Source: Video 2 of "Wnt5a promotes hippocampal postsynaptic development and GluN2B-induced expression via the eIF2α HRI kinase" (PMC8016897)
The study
The authors treat mouse hippocampal neurons, brain slices and synaptosomes with the secreted ligand Wnt5a and examine dendritic spines, synapses and NMDA receptors. They also test whether the kinase HRI, which phosphorylates the translation factor eIF2α, is involved, using an inhibitor (HRI-i) and knockdown.

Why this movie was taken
It is one of four movies comparing F-actin in the protrusions of cultured neurons that were untreated (Video 1) or treated for 1 h with recombinant Wnt5a (Video 2, this one), recombinant Wnt5a plus HRI-i (Video 3) or HRI-i alone (Video 4). The neurons, from embryonic day 18 mice, were transfected with EGFP-LifeAct, which labels F-actin (shown in grey), and filmed live at day 10 in culture on a spinning disc microscope with a 100× oil objective at 37 °C. Single panel; one frame every 3 s for 1 min 30 s; the printed clock reads min:s. A scale bar is drawn, but its length is not given.

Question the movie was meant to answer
After 1 h with recombinant Wnt5a, do the actin-labelled protrusions of the neuron move or change over the recording, and if so, how?

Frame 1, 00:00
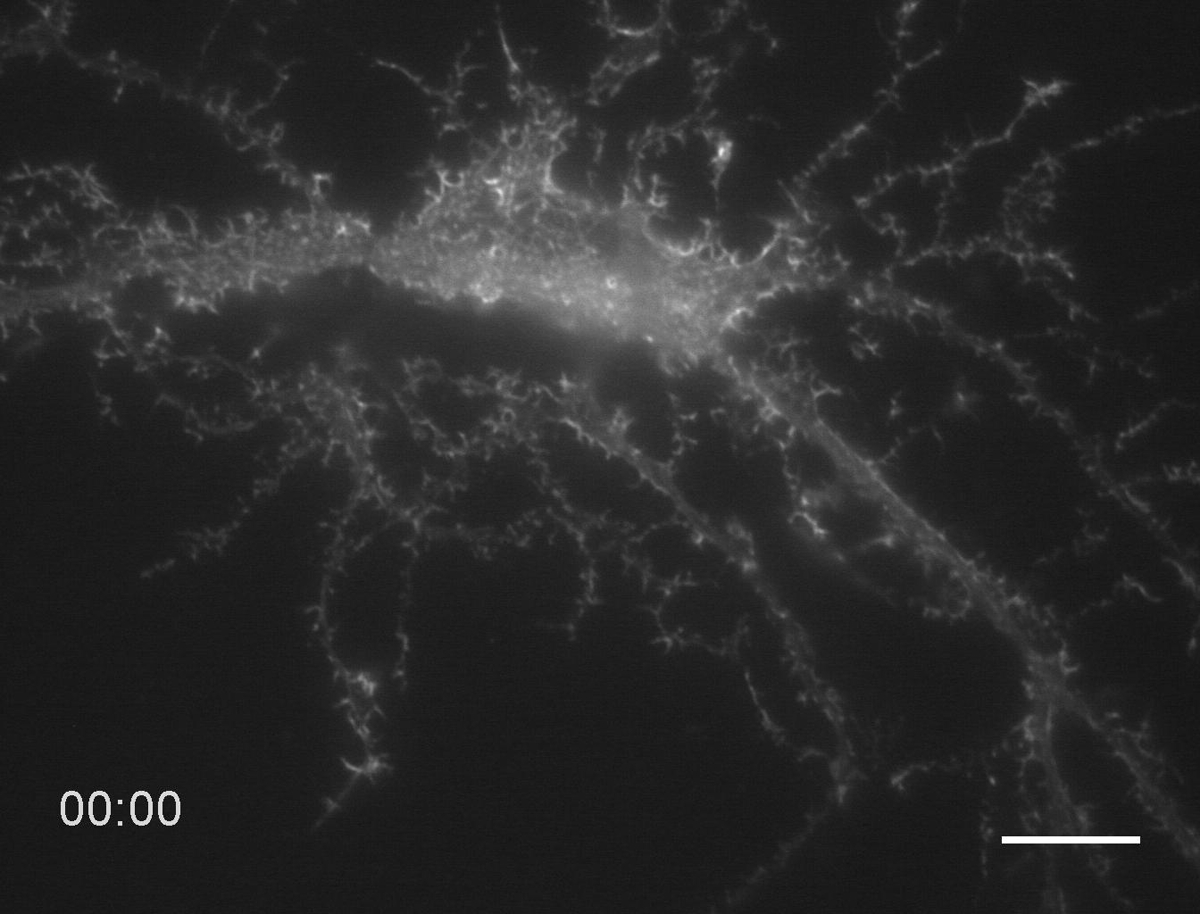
This neuron at day 10 in culture is still building its dendritic arbor. Its soma gives rise to thick dendrites and finer branches, and nearly all of them bear short protrusions rich in LifeAct-labelled F-actin. Many are thin, bent or forked and few show a clear spine head, so they look more like filopodia and immature spine precursors than mature spines. F-actin also lines curved edges of the soma between emerging processes and forms small foci over its surface. The smooth haze in the soma and thick dendrites is probably unbound probe and out-of-focus actin.

In young neurons generally, such protrusions extend when actin polymerises at the tip faster than filaments flow back and disassemble, and they retract when that balance reverses. This lets dendrites search for axons, and some contacts stabilise into spines. Wnt5a is known to signal through Frizzled and Ror receptors to calcium, JNK and Rho-family GTPases, which can shift that balance. HRI could add a translational route through eIF2α.

Wnt5a has already acted for an hour, so the recording samples an established state rather than the onset of the response. The arbor is densely covered with protrusions and has no obvious beading or fragmentation, but one frame cannot show whether they move, or whether Wnt5a caused this density.

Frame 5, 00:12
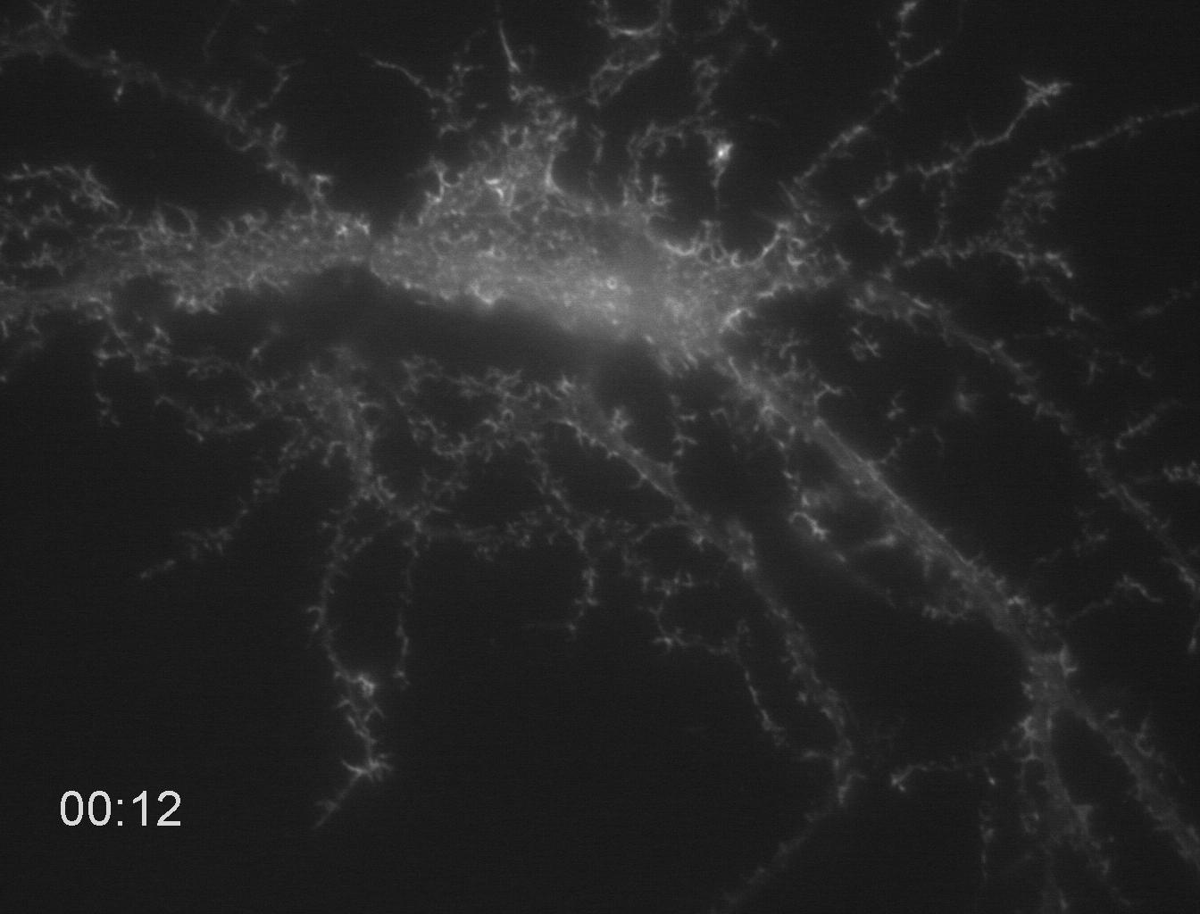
Within these first 12 s, the neuron is already remodelling the tips of its protrusions, while the dendrites that carry them stay still. On the thin tapering branch, a triangular side swelling sends out a fine point that was not there at 00:00. One filopodium on the star-shaped, growth-cone-like end of another branch lengthens, and short tips on many other dendrites bend or shift. About 6% of the protrusion area outlined by F-actin is newly occupied and about 6% is vacated, far more than noise gives, and the shafts do not drift. Most protrusions can still be matched one to one, and none turns into a headed spine.

Equal gain and loss at separate tips is what local polymerisation and disassembly would produce, with no bias toward growth or collapse. It fits a fast-exchanging filament pool: in dendritic spines studied elsewhere, the dynamic pool of F-actin turns over in under a minute (PMC4122166). LifeAct shows where filaments are, not how fast subunits exchange, so the turnover itself is inferred. An hour of Wnt5a has not frozen these protrusions, but whether it makes them livelier needs the untreated neuron.

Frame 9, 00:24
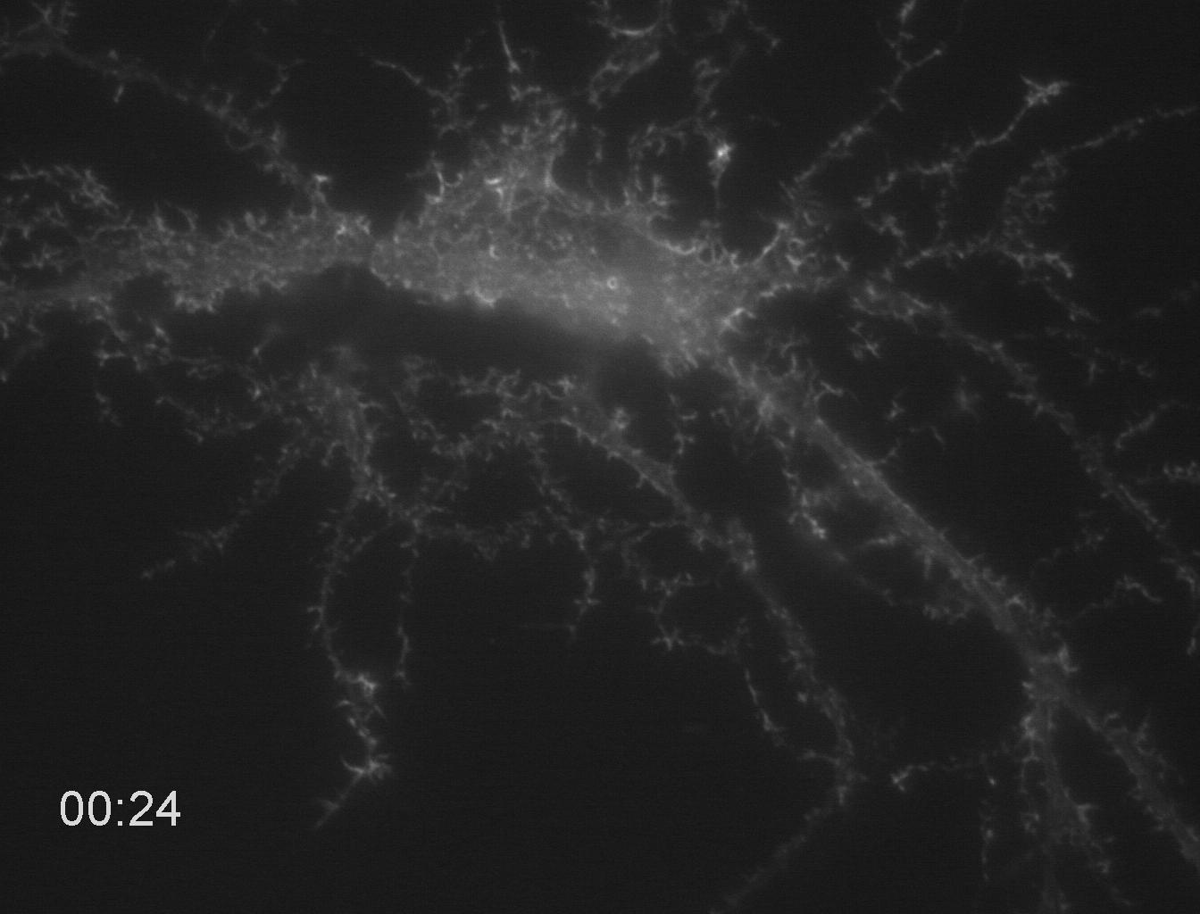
The neuron goes on remodelling its protrusions, again with gain and loss nearly equal. On a fine branch beyond the soma, F-actin shifts between the two arms of a V-shaped protrusion: one arm brightens into a short rod while the other thins. On the outer edge of the thick dendrite, a small spike that was barely labelled at the start becomes more distinct. The F-actin edge across the distal dendritic fork loses its squared outline. The hooked protrusion beside the thick dendrite changes the direction of its end prongs but is still forked. Filaments probably disassemble in one arm or prong while they assemble in the next, so a protrusion can change direction without changing its base. The dendrites stay in focus and in place, so focus does not explain these local changes.

On the soma, the curved F-actin edge between processes and a small actin ring persist. The ring might surround a membrane invagination or vesicle, but nothing here identifies it.

The arbor is therefore stable while its tips explore; attributing that to Wnt5a needs the untreated comparison.

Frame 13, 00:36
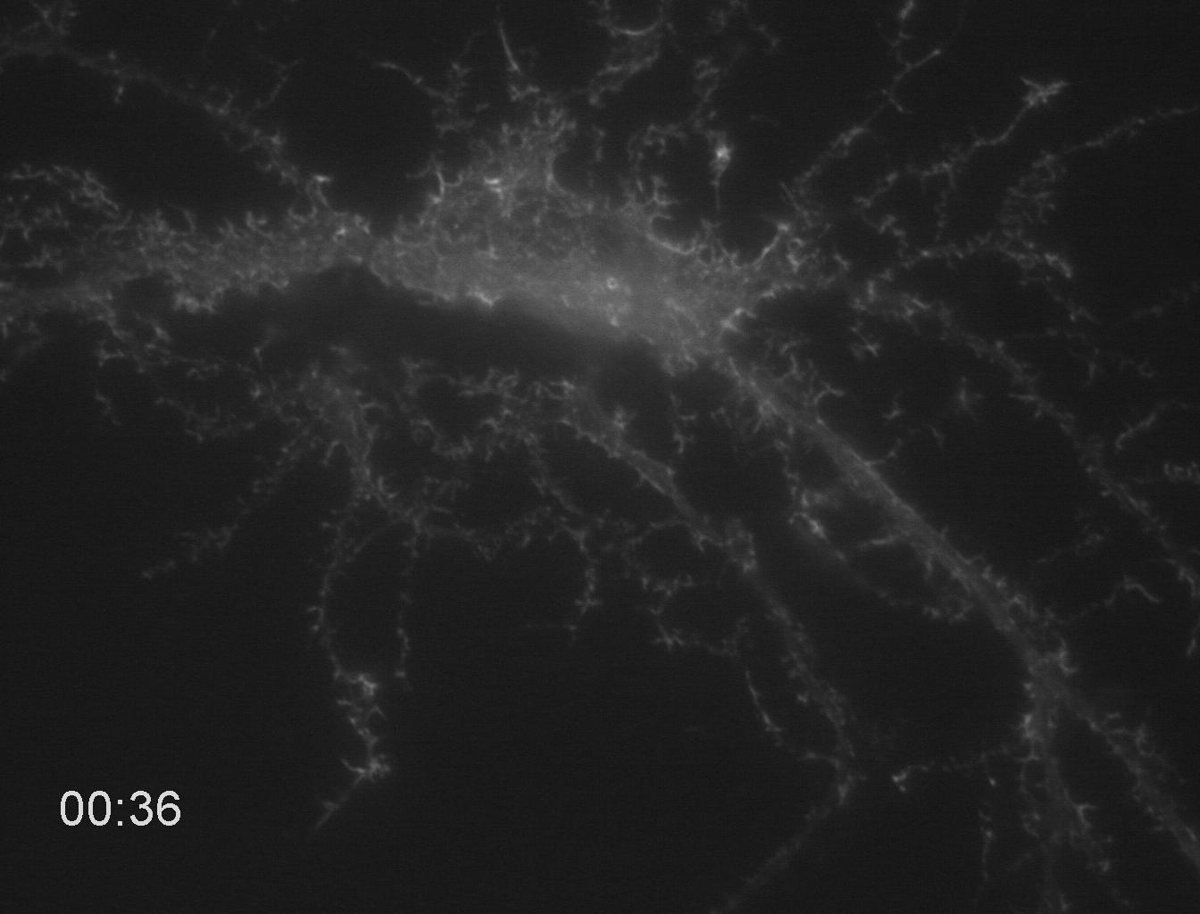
The neuron now draws F-actin together in some protrusions while it extends others. The hooked protrusion beside the thick dendrite loses its end prongs and starts to condense, so its F-actin gathers in one body. The compact focus on the thin process above the soma loses a small tip on its far side. Meanwhile the spike on the outer edge of the thick dendrite has become a clear short filopodium. A faint process that linked two neighbours above the soma thins in its middle, which could be retraction or local loss of F-actin. The actin ring and the curved edge on the soma persist.

Condensation of a forked protrusion could come from prongs disassembling, or from myosin or crosslinkers pulling filaments together; LifeAct alone cannot tell these apart.

Fine foci over the soma become less distinct as LifeAct signal fades everywhere. Detail stays as sharp as before, so bleaching explains the fade better than actin loss or defocus.

Spike growth and prong loss at the same time keep overall coverage about constant. The neuron is motile but balanced, and one treated cell does not show whether Wnt5a sets that balance.

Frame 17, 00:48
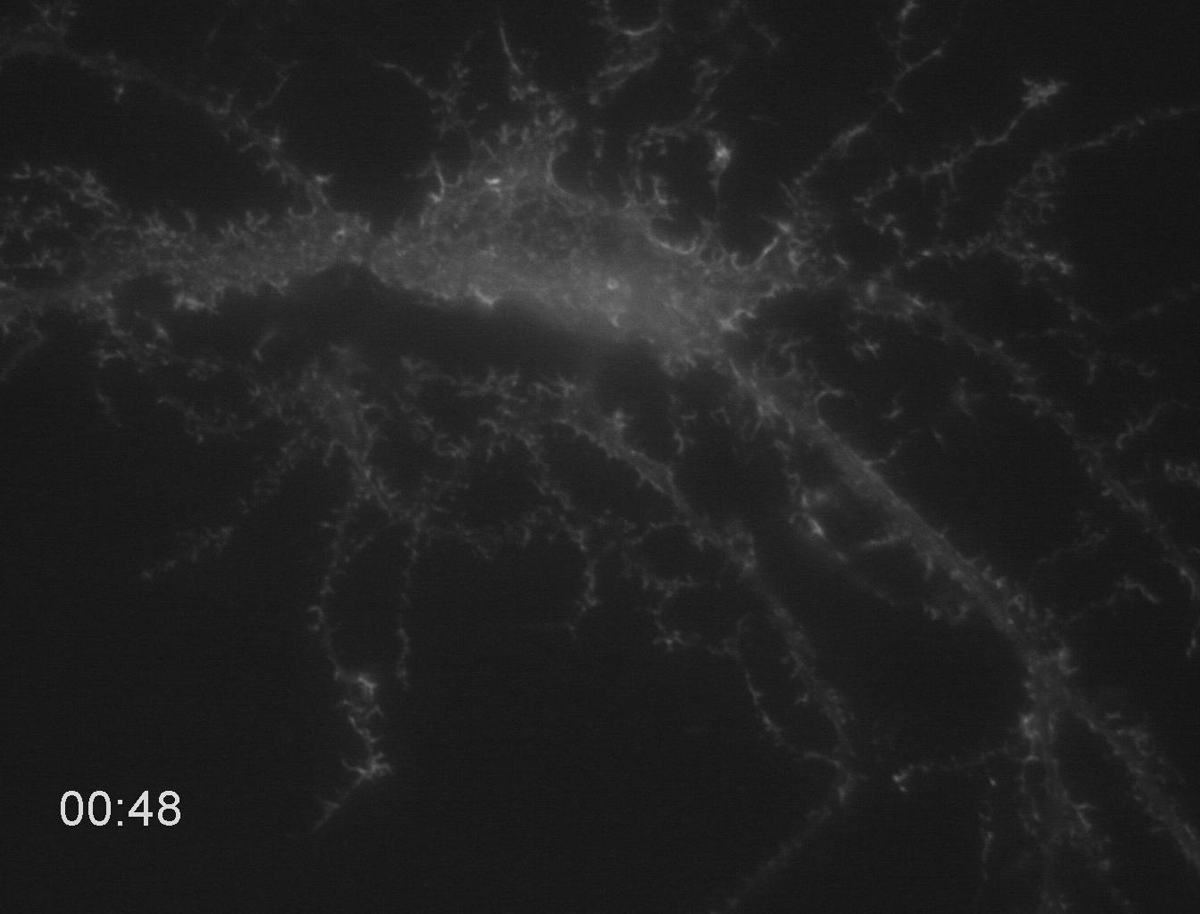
The neuron now grows a new side filopodium: on the thin tapering branch, what was only a faint nub at 00:36 has become a short prong standing clear of the shaft. At the same time a blunt, F-actin-rich branch end on the arbor beyond the soma pulls back and splits into two points. On a fine process that leaves the field, F-actin that had been spread along its outer stretch begins to gather into a bead. The cluster at the distal dendritic fork, spiky at 36 s, looks more compact. So protrusions are being started, withdrawn and condensed within the same 12 s at separate sites, which points to control at each tip, not a wave through the cell.

Beside the soma, the curved F-actin edge gradually strengthens into a crescent at the base of a slanting protrusion. The somatic actin ring is also still there, so it is a lasting structure rather than a brief endocytic burst, which typically lasts seconds.

The dendrites and most bases stay anchored. That is how exploratory filopodia on young dendrites usually behave, but the movie does not show that Wnt5a drives it.

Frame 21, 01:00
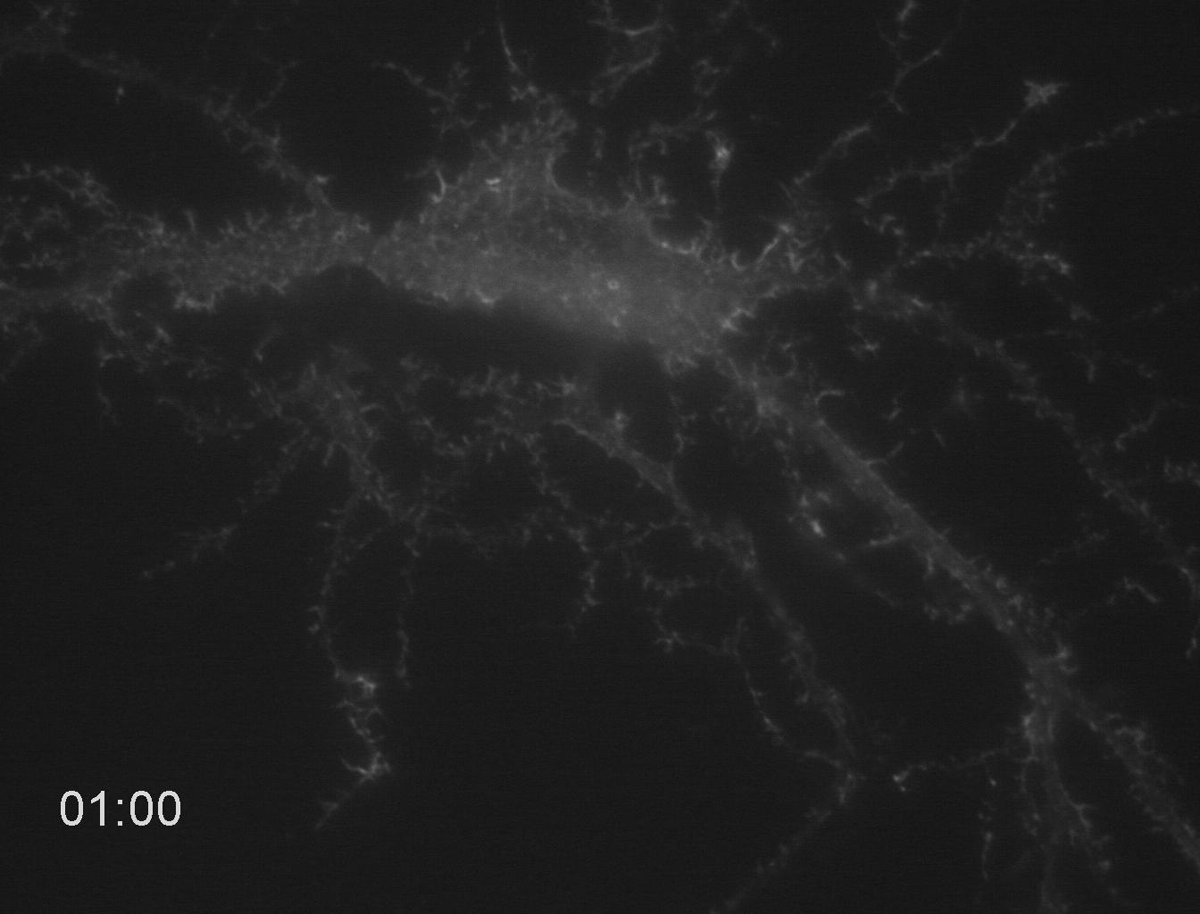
The neuron extends its new side filopodium further, while a filopodium elsewhere retracts. On the tapering branch, the prong reaches further from the shaft than at 00:48. On the star-shaped branch end, the long filopodium that had been growing since the start now shortens, by about 0.2 µm if the scale bar is 10 µm, as the size of the soma suggests. The same tip has thus grown and then withdrawn within a minute. That reversal shows cycling between assembly and disassembly more directly than any brightness change could.

The hooked protrusion beside the thick dendrite is now one compact, spindle-shaped body with a fainter arched tail. On the fine process that leaves the field, the F-actin bead lies further inward and the stretch beyond it dims, consistent with retraction of F-actin along the process.

Along the soma margin, the curved actin edge and its crescent persist without breaking up, and the somatic ring remains. F-actin arcs there last longer than the tips on dendrites keep one shape, probably because crosslinked or membrane-anchored filaments are rebuilt in place. Growth and loss are still about equal over the whole arbor.

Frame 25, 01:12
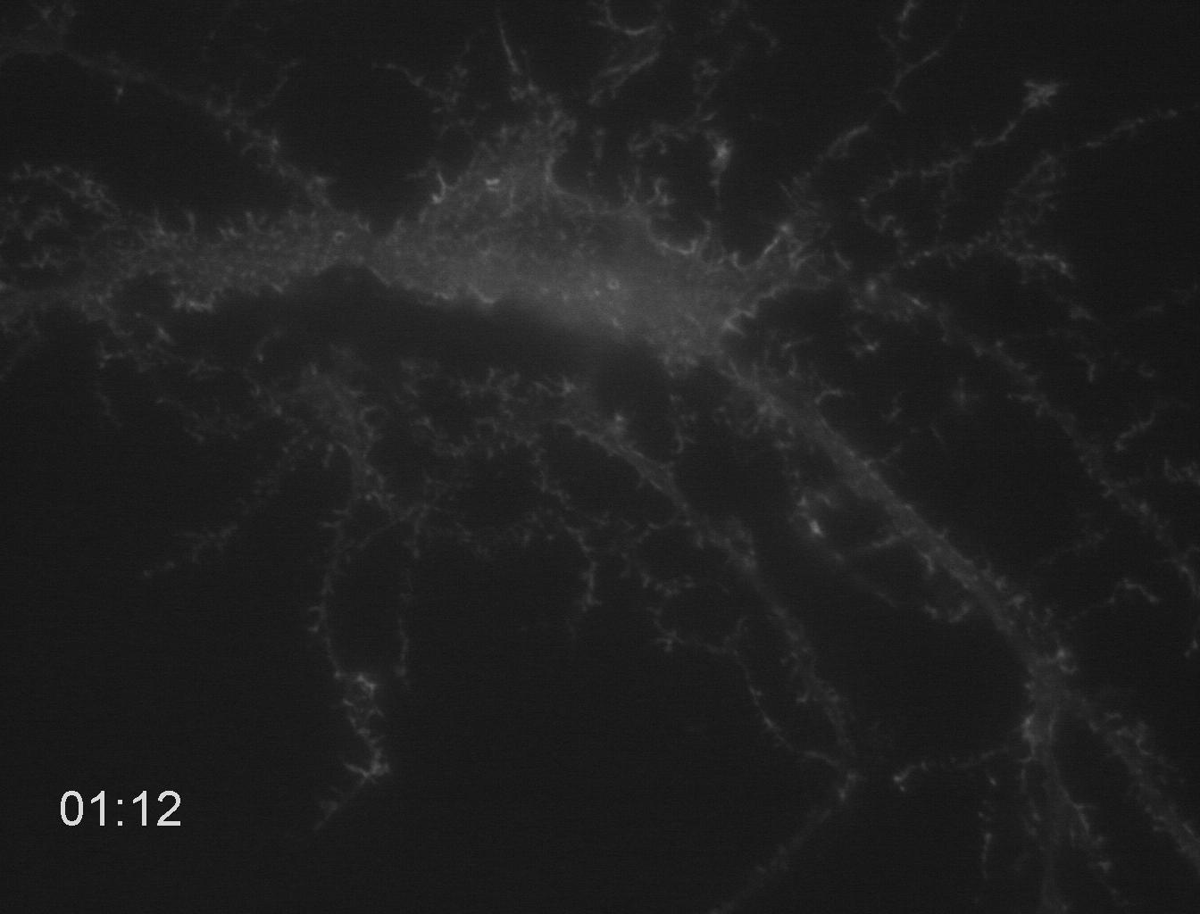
The neuron keeps extending one side filopodium while another process loses F-actin from its outer end. The prong on the tapering branch has lengthened by about half a micrometre since 00:24, if the scale bar is 10 µm, and now stands well clear of the shaft. On the fine process that leaves the field, F-actin is concentrated in a bead further inward, and the stretch beyond it is barely labelled. This looks like withdrawal of F-actin toward the cell, although the membrane could still reach out there unlabelled. The branch end that had split now trails a fine new point, and the process bridging to the thick dendrite loses part of its F-actin.

The curved actin edge of the soma and the slanting protrusion beside it stay in place, and the somatic ring persists, though fainter with the general fade.

The dendritic shafts do not shift or contract, so these changes belong to individual protrusions. Adhesion probably holds the shafts and the bases while filaments at the tips assemble and disassemble. LifeAct shape shows that reshaping but cannot give subunit turnover, or show that Wnt5a causes it.

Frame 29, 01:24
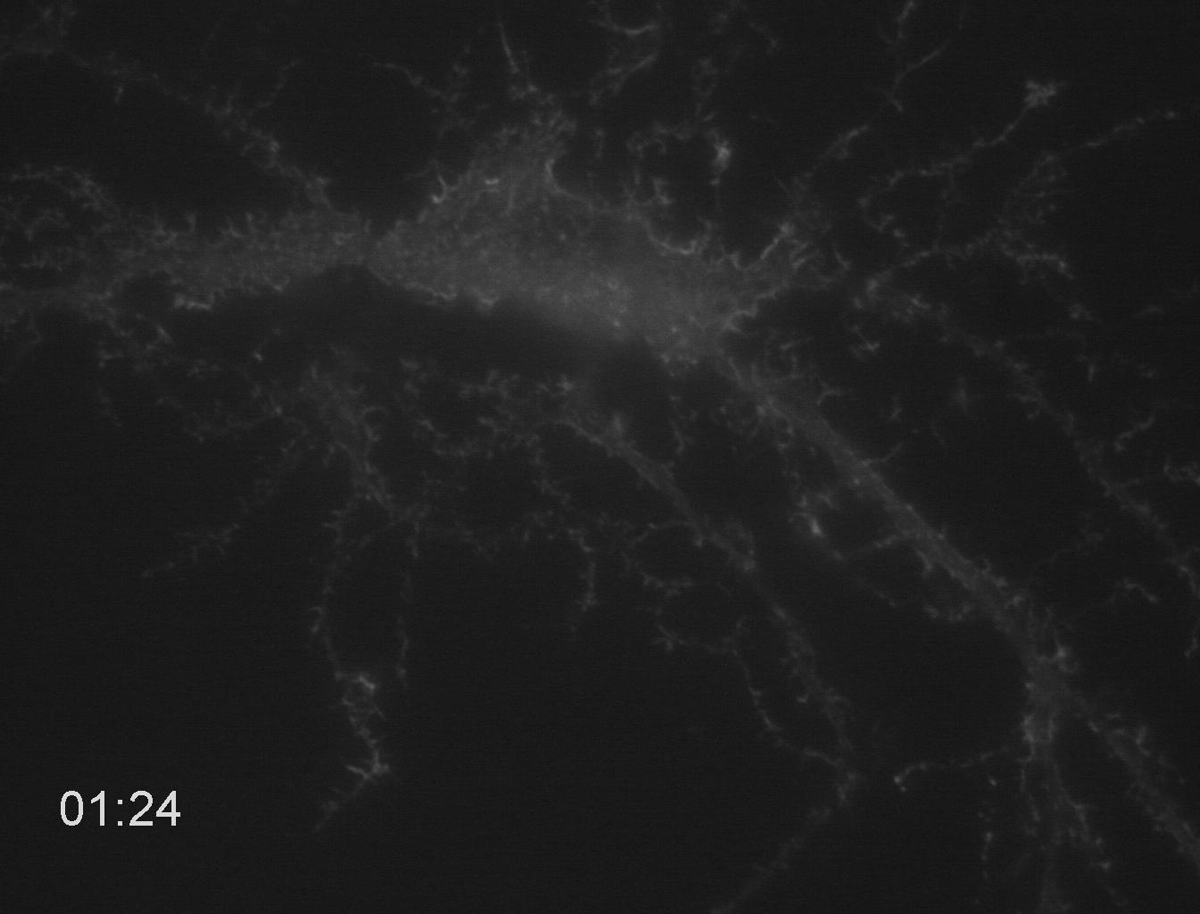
The neuron is still moving its protrusions at 01:24, and several now change direction more than length. The spike on the outer edge of the thick dendrite swings from slanted to upright about a fixed base. A small protrusion on a fine branch beyond the soma curls into a hook. The star-shaped branch end continues to draw in its points and becomes rounder, and the curved spike beside the dense F-actin cluster on the tapering branch shortens. The new side prong on that branch persists. Pivoting about a fixed base suggests that the base is anchored while filaments rearrange along the protrusion, by uneven assembly or by pulling; the movie cannot separate these.

The somatic actin ring is still present at the same place, weaker in contrast as LifeAct fades, so it has now lasted 84 s. The curved edge beside it also persists.

The amount of remodelling is about the same as in the first 12 s. The motility is therefore sustained, not a brief burst after the start of illumination, and gain and loss remain balanced. Whether an hour of Wnt5a produced this state needs the untreated and HRI-i recordings.

